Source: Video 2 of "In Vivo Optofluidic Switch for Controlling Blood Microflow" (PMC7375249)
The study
The authors use scanning optical tweezers (a 1064 nm laser steered rapidly between several trap positions) to hold and arrange natural red blood cells inside vessels of living, tricaine-anaesthetised adult zebrafish (90 days old), and test how this relates to local blood flow. They call a group of trapped cells an "optofluidic switch".

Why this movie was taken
It follows red blood cells at a vessel site with two possible outflow branches, I and II, with the trapping laser applied at the entrance of branch II for part of the recording. It is a single-panel, unlabelled transmitted-light view through a 60x water-immersion objective; no fluorescent marker is used and no genotype is given. Red arrows in the paper mark flow direction. Printed text gives a heading, a "Switch state" and "Speed: x3" (playback). In the text, ON and OFF describe a branch open or closed to flow; that the label means the same is assumed. Camera maximum 60 Hz; no clock or scale bar is visible in the frames seen. The branches are not labelled in those frames.

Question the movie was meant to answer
What paths do red blood cells take at this branch point with and without the laser traps, and does the path depend on the switch state?

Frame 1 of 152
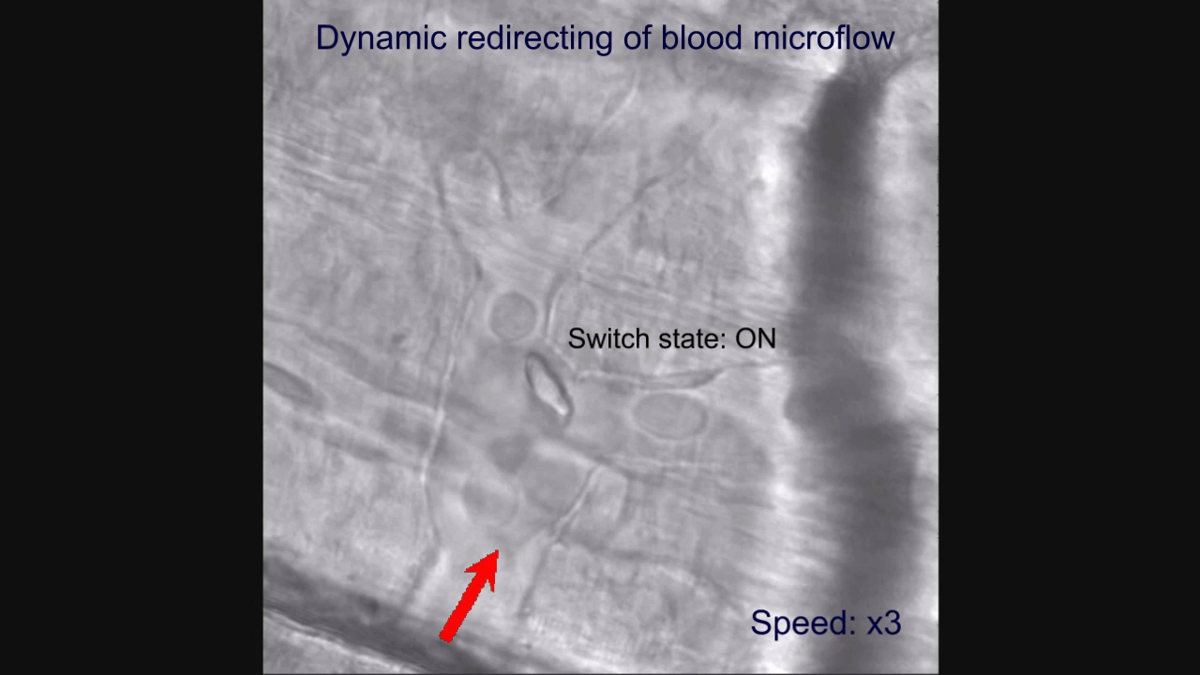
Blood is entering a small vessel fork in a living adult zebrafish, and red cells occupy both daughter vessels, so both routes appear to be accessible. The printed arrow gives the direction of flow in the parent vessel, where several overlapping cells approach the junction. One cell lies in the branch that continues roughly straight ahead and another in the side branch, while a third sits on edge near the wall that divides them. Thin endothelial walls outline the lumens. The red cells show up by refraction and haemoglobin absorption, and their round, oval and narrow profiles fit flattened ellipsoidal discs seen at different tilts. Fish red cells are also nucleated.

In microvessels generally, pressure difference and resistance set how plasma divides at a fork, and cells tend to follow the faster stream. Here a single cell fills much of a branch's width, so a few held at one entrance could raise its resistance and divert those behind. The infrared traps test that idea.

The label reads ON, presumably meaning that the switched branch is open, and no cluster plugs either entrance. A single frame cannot show speed, or whether the edge-on cell is trapped, resting against the wall or just tumbling past.

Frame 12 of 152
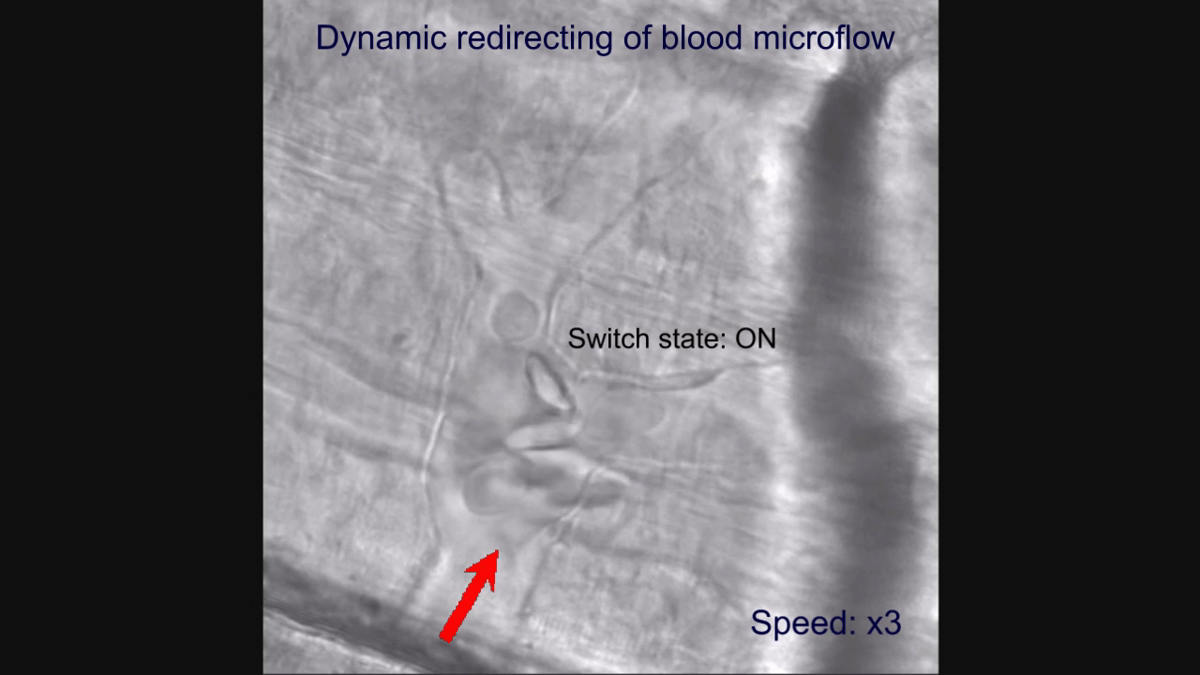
Red cells keep entering the side branch, while the route straight ahead carries no visible cell traffic. The round cell there and the edge-on cell at the dividing wall barely move, whereas neighbouring cells appear and clear within a frame or two. The side branch's first oval cell leaves, another passes through it, and by now a loose group has arrived at the junction, with one narrow cell turned toward that opening.

This corrects my first reading that both routes were equally accessible: the straight branch is probably closed to cells, or nearly so. The round cell is probably parked in slow plasma, and the edge-on cell may be lodged or weakly stuck where the two streams part. Optical traps do turn disc-shaped red cells edge-on along the beam (PMC9867239), so a trap on the wall cell is possible. The round cell lies face-on, however, and nothing in the frames reports the laser.

If ON means an open side branch, natural parking is the simpler reading. Either way, cells parked along the straight route would add to its resistance and favour sideways flow.

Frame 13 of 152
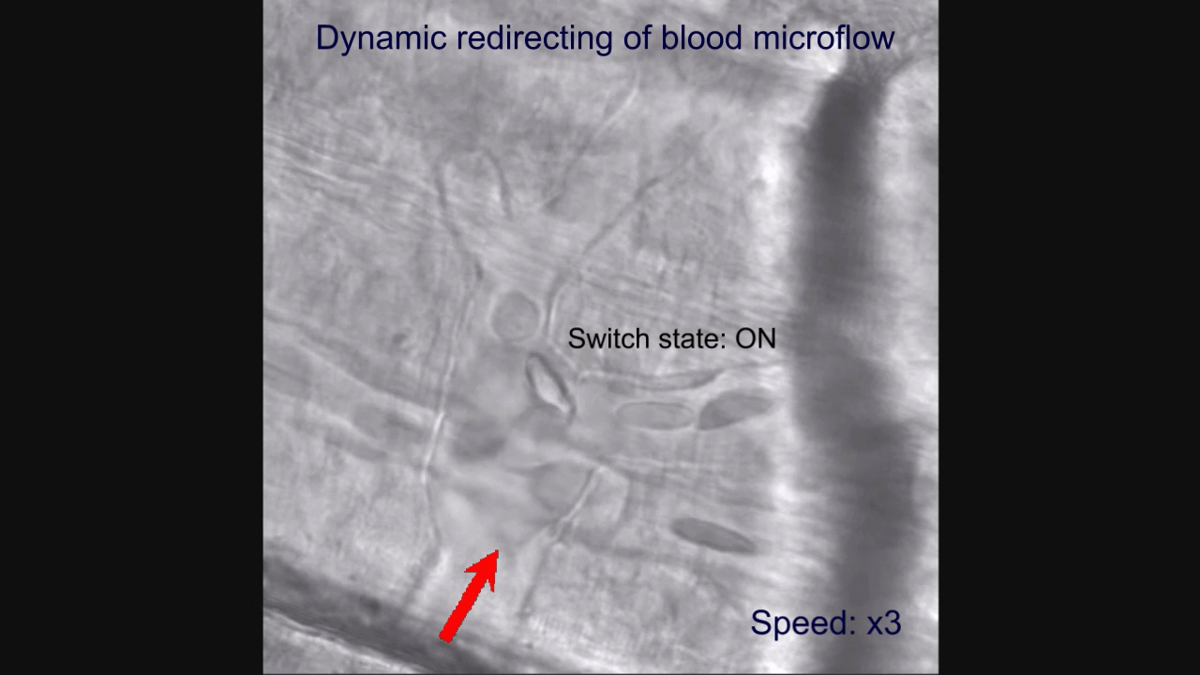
The junction is still sending its red cells sideways: the loose group at the opening has cleared within one frame interval, and two cells now lie one behind the other in the side branch. Both are drawn out along its axis, as expected when flattened cells enter a narrow lumen and shear aligns them with the stream. They may be members of the earlier group, but cells moving this fast cannot be matched individually between frames. New cells have already replaced them in the parent vessel.

The round cell and the edge-on cell at the dividing wall have held position and tilt while this traffic passed beside them. The edge-on cell is therefore lodged, adherent or otherwise restrained, though its stillness alone does not say which.

Another elongated cell appears beyond the parent wall, outside the side branch's apparent border. It may be in a further outlet or a vessel at another depth, so the local network could be more complex than a simple two-way fork.

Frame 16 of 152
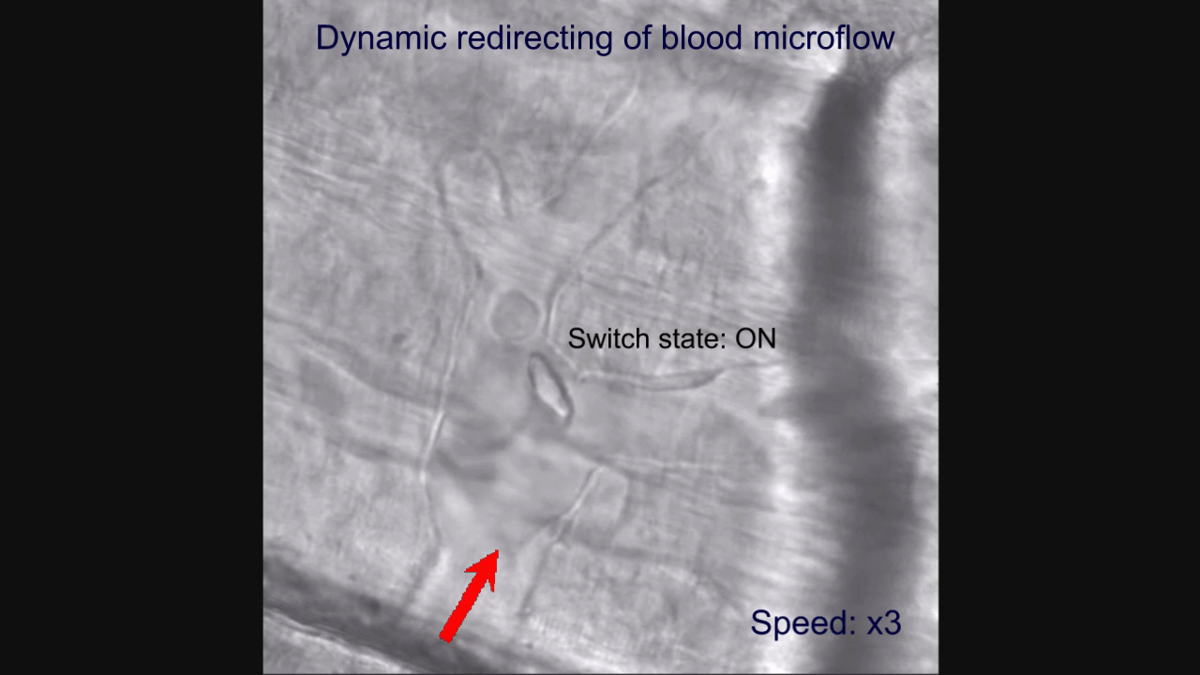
The side branch drains its red cells faster than the parent vessel replaces them, ending this interval with its visible stretch nearly empty and perhaps one cell leaving beneath the pigment at its far end. The two cells seen earlier give way to single elongated ones, then none. Red cells usually reach microvessels in irregular trains, so this is probably a gap in supply. Plasma may still be flowing, since only cells reveal it.

The round cell and the edge-on cell keep their place and tilt through both traffic and lull, and no cell passes into the straight branch. Slow plasma for the first and lodging or adhesion for the second would explain this.

Red cells also appear briefly in a vessel on the opposite side of the parent, and the cell beyond the parent wall has gone. Both support a more complex network than a two-way fork. Those vessels may feed the junction, drain it or cross at another depth, so the side branch may not receive all the diverted blood.

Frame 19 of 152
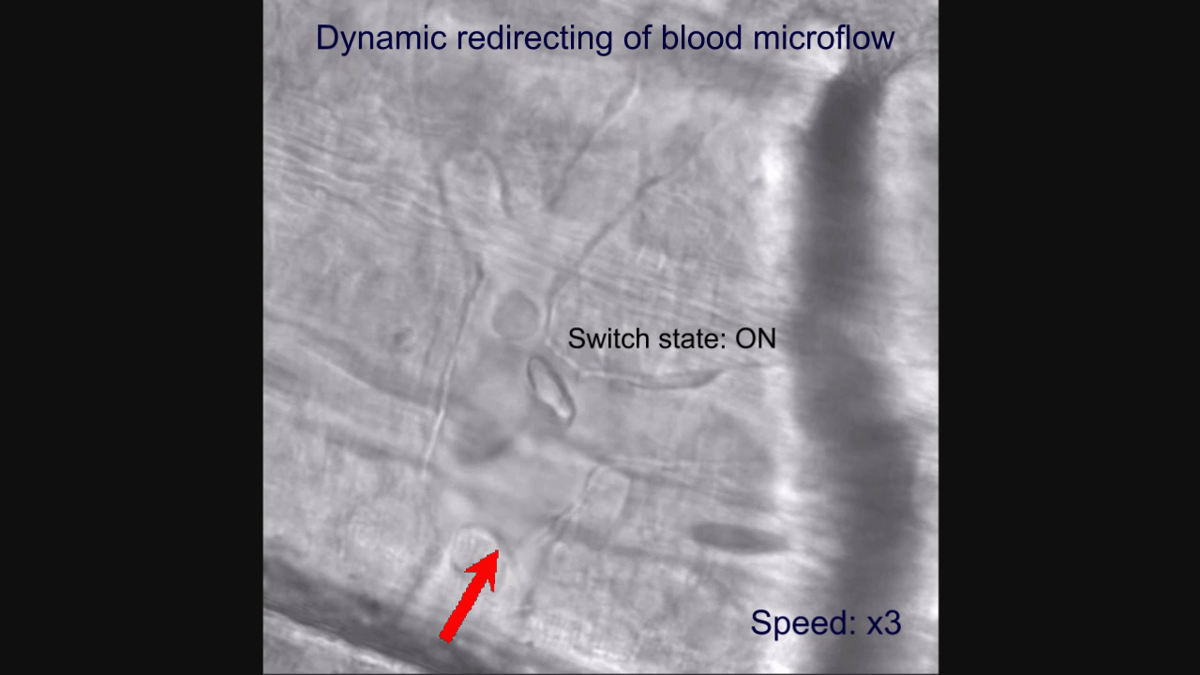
The lull in the side branch continues: its visible stretch holds no cells through this interval. By the end, one rounded, bright cell has come up the parent vessel, so supply is sparse rather than stopped. Plasma flow during the gap cannot be judged.

A second route is carrying cells meanwhile. A narrow cell briefly lies across the parent vessel, and later another appears beyond the parent wall, outside the side branch, where one was seen before. Both point along the line joining that spot to the vessel on the opposite side. A separate vessel crossing at another depth would explain this most simply, so those cells probably should not be counted as diverted blood, although a real connection remains possible.

The round cell and the edge-on cell stay put with unchanged tilt. Being held through weak traffic as well as strong fits a cell lodged or adherent at the divide, and the straight branch still receives no cells.

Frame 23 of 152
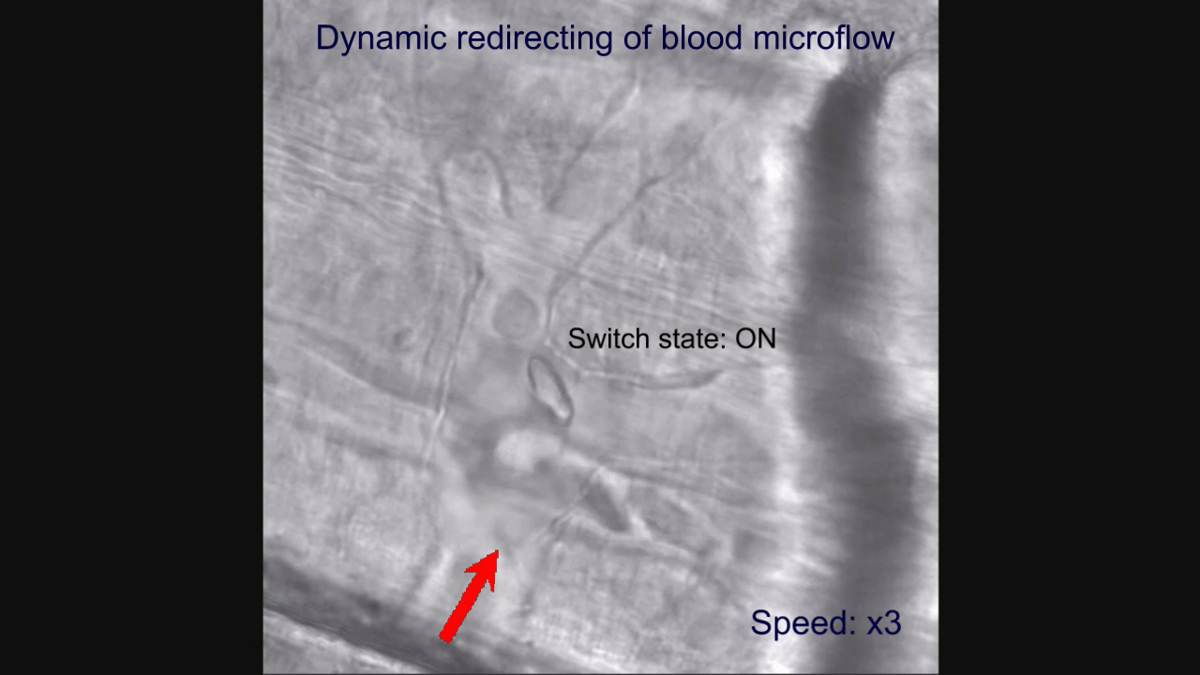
Flow in the parent vessel now looks sluggish. What is probably the same bright cell can be followed for the first time, advancing in short steps from near the arrow toward the edge-on cell while changing tilt. By the end it lies just short of that cell and has entered neither branch. Crowding at the entrance by the lodged cell could slow it, but so could a dip in driving pressure or contact with the wall.

Meanwhile, other cells pass much faster along the crossing route: one shows in the opposite vessel, then one at the parent wall, and finally two elongated cells lie beyond it. The parent's wall line stays visible across them, and their speed differs from the parent cell's, which favours a separate vessel at another depth. Some of the traffic I called diverted may therefore have belonged to that vessel, weakening the case for redirection.

The round and edge-on cells remain fixed, and the straight branch gains none.

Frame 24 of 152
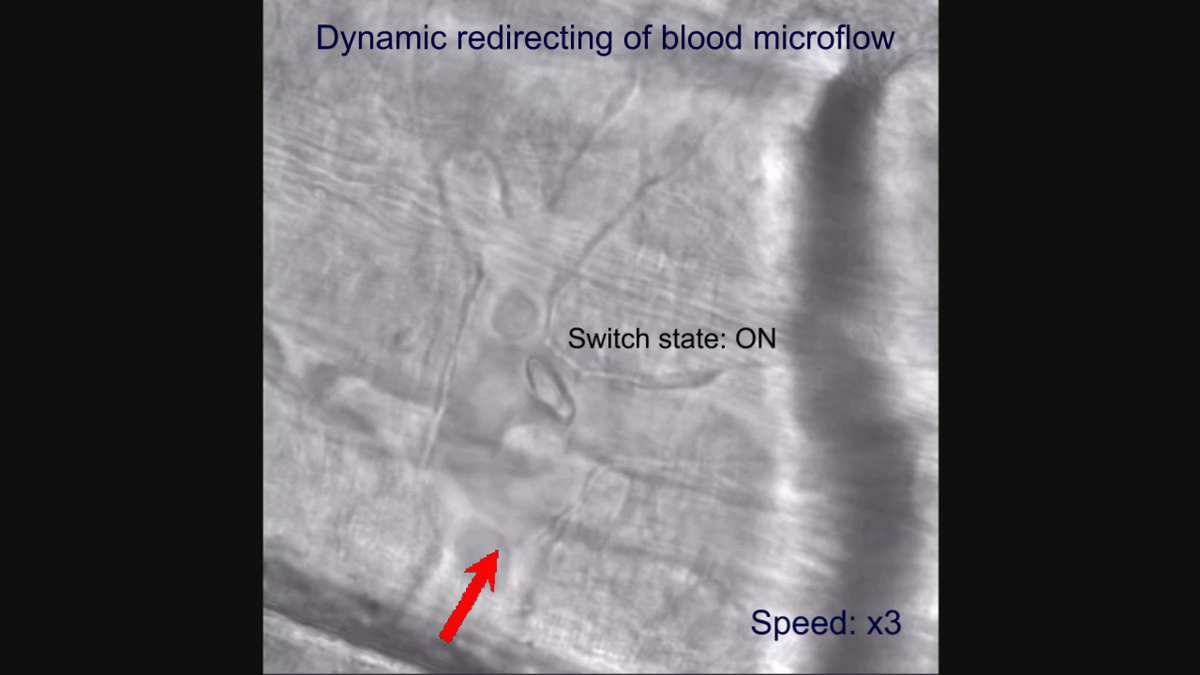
The crossing vessel is refilling with red cells: the two elongated cells beyond the parent wall have cleared, and a new out-of-focus group occupies the opposite vessel. This repeats the earlier order, from the opposite side toward the far side, so flow there probably runs that way in irregular trains. The cells cannot be matched individually, however. Their blur and the parent wall's uninterrupted line still favour a vessel at another depth over an outlet of this fork.

In the parent vessel, a rounded cell is now visible near the arrow, so supply continues sparsely. The cell just short of the edge-on cell has advanced only slightly and still enters neither branch. It may be slowed by that cell, but generally weak flow in the parent could do the same.

The round cell is unmoved, and the edge-on cell keeps its place with at most a slight change in tilt, as a restrained cell might when jostled. Both branches gain no cells, so this interval shows no redirection.

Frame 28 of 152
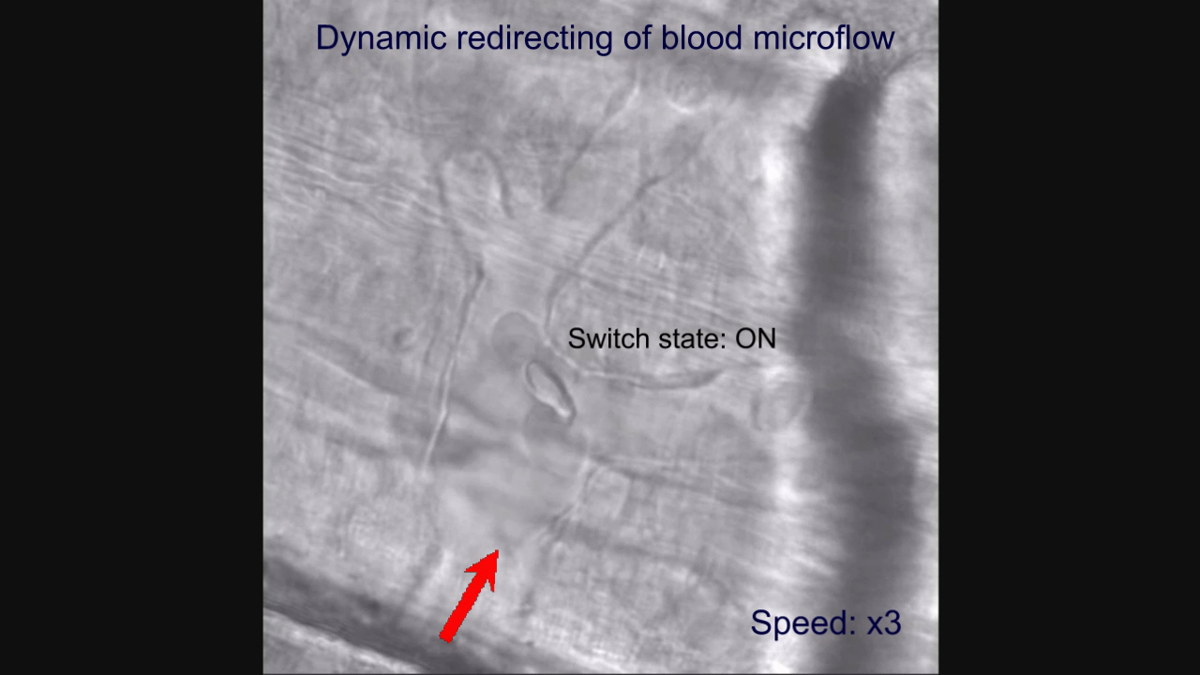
The fork again delivers cells to the side branch, and this time one passage can probably be followed. The cell that had slowed just short of the edge-on cell slips beneath it, reappears elongated in the side branch, then reaches the pigment at its far end. Its steps lengthen severalfold once past the junction, as if it had been slowed by crowding or turning at the entrance. Inside the branch it looks coarsely mottled, so it may be a leukocyte instead of a red cell. The next cell, a smooth oval red cell, advances from near the arrow to the same opening. This restores some support for sideways routing, since these cells come up the parent vessel, while separate out-of-focus cells continue along the crossing route.

The edge-on cell holds its place as they pass, tipping only slightly, as a lodged or weakly adherent cell would. The round cell is less constant: by the end its outline is altered and a darker profile overlaps the gap toward the edge-on cell. It may have tilted or shifted, or a second cell may have joined it, so the straight branch's entrance is not necessarily sealed. No cell is seen traversing that branch.

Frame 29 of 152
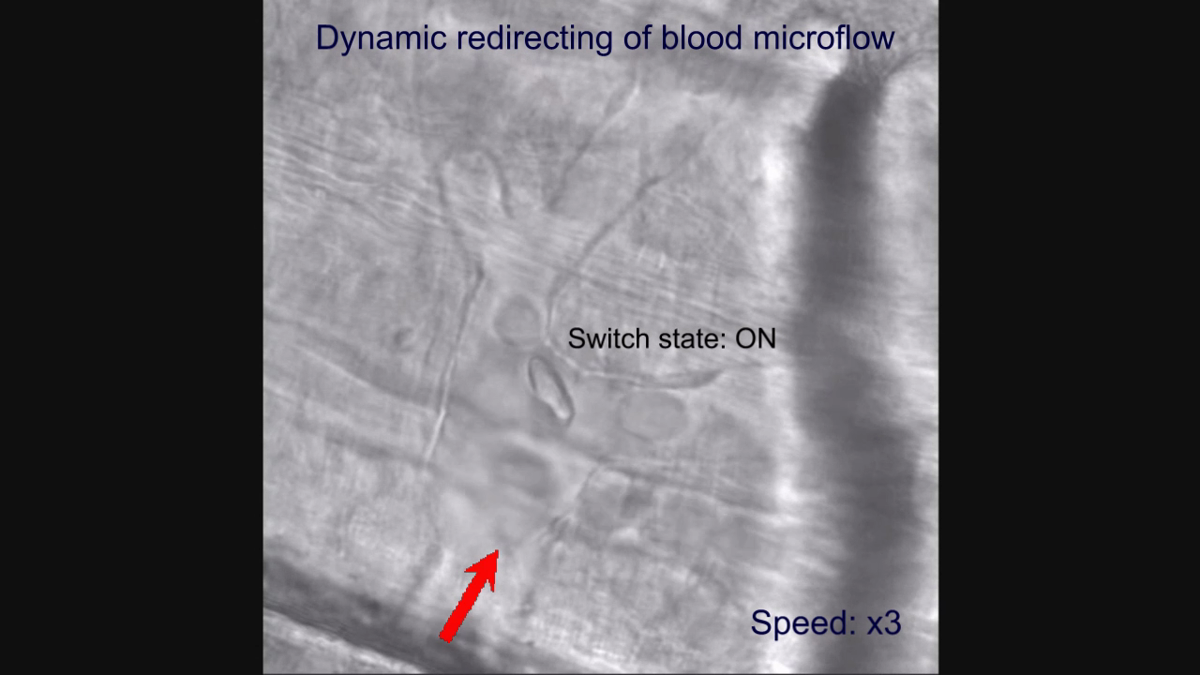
The side branch takes a second followable cell, this one clearly a red cell: the oval one that lay beneath the edge-on cell is most simply the cell now midway along that branch, while the earlier one at its far end has gone, presumably under the pigment. Two cells in succession have thus come up the parent vessel and turned sideways, the most direct support so far for that route. The newcomer shows a broad, oval face, so it has turned within the lumen without being squeezed.

The round cell has its clean outline back at almost the same place, and the darker profile beside it has gone. My suggestion that it had shifted or been joined now looks weaker; a passing or overlapping cell probably altered its appearance briefly. It and the edge-on cell therefore still look parked, and the straight branch gains no cells.

A blurred, dark cell lies across the parent vessel, tilted along the crossing route, so it probably belongs to that vessel rather than the next arrivals.

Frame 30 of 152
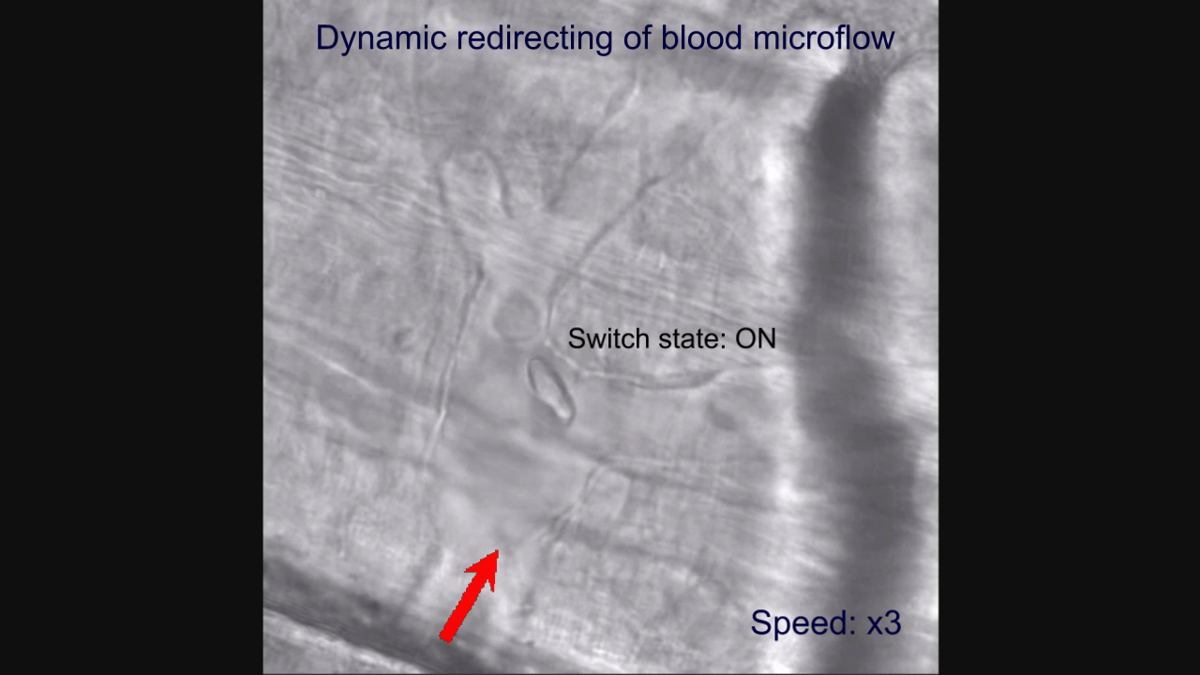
The side branch clears its second followed red cell, and no replacement is in sight. The broad oval cell has left mid-branch. A small, dark, narrow profile near the pigment is probably that cell, carried downstream and turned toward edge-on, since a flattened cell looks narrower and denser when light crosses its longer path. It could instead be a different cell, as one interval is too coarse to follow the turn.

The parent vessel now holds no sharp cell, so supply has probably lapsed again. The blurred cell lying across it has given way to faint streaks along the crossing route, with another blurred profile in the opposite vessel. Its quick disappearance, without a cell arriving at the fork, supports my reading that it belonged to that separate vessel.

The round and edge-on cells keep their place and tilt, and the straight branch gains no cells. With nothing arriving, this interval does not test routing.

